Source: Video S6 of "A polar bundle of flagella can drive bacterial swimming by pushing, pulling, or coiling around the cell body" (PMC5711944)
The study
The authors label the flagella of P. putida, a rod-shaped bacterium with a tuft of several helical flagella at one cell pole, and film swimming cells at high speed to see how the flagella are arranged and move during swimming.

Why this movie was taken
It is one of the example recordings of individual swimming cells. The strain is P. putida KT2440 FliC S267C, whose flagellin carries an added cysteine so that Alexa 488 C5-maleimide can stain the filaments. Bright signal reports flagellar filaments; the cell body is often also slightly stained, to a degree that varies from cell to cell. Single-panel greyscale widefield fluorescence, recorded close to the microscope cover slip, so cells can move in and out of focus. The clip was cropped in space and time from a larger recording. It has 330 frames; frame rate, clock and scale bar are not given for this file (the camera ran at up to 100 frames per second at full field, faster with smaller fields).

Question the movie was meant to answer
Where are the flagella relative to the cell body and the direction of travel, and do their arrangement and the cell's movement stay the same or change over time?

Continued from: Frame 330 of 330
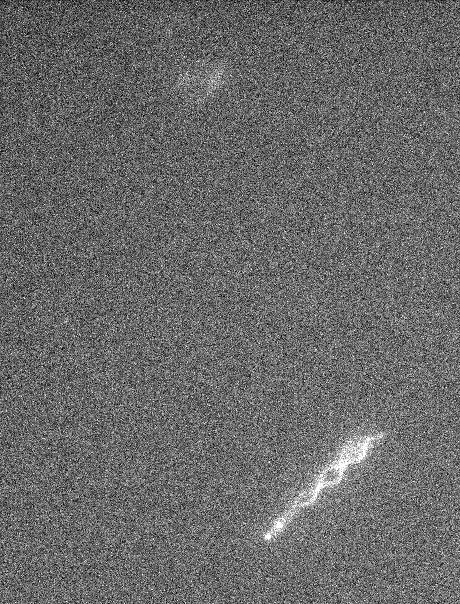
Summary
*P. putida* swims by rotating a polar tuft of helical flagella; the stained FliC reports the filaments, while motor activity must be inferred. One cell came up toward the focal plane by about frame 17 and swam with its body leading and its flagella trailing. Its run was interrupted by repeated stops: around frames 32–44, 73–109 and 148–162, briefly around 306–312, and again from about 322 to the end. At the stops the bundle loosened, most clearly at 148–162, when helical strands parted behind the body; then it closed and the run resumed in the same direction. Brief gaps near 263 and 276 opened without a full stop. From 131 to 330 the cell covered roughly two and a half visible lengths, turning about 100 degrees in one sense at nearly constant length. I saw no reversal.

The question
The flagella lie behind the cell body, which leads: this cell is a pusher. The leading third is a dim, straight, narrow rod with two bright spots at its tip, and the cell hinges where that rod ends (45, 108). The helix starts at this point, and strands part from it (80, 160, 276, 330). A pushing cell recorded in the same study shows the same dim front and brighter rear, whereas a wrapped cell is short and coiled up to its leading end. Position and direction therefore stayed the same, while bundle tightness and speed changed together: a tight bundle in runs, a partly disassembled one in stops. No switch to pulling or wrapping occurred. Rotation sense is not resolved here; in *P. putida*, pushing goes with counterclockwise motor rotation (PMC9765564).

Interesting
The two tip spots report the body's rolling. During runs they swing across the axis about once every four to five frames; they almost freeze late in the 73–109 stop and in those at 148–162 and 322–330, and swing about half as fast near 306–314. The bundle's outline also changes little from frame to frame in the long stops. The motors therefore probably slow or stop together, and drag alone is not enough. What the spots are is a guess; a membrane stain in a second colour would help.

Stops did not lead to reversals. The motors may pause and restart in the same sense, or reverse too briefly to move the cell. Faster imaging of filament handedness and rotation could tell.

The cell curves to its right, as does the pushing cell in the companion recording, while a pulling cell there curves left. Counter-rotation of body and bundle beside the glass is the probable cause; the curve should fade away from the surface.

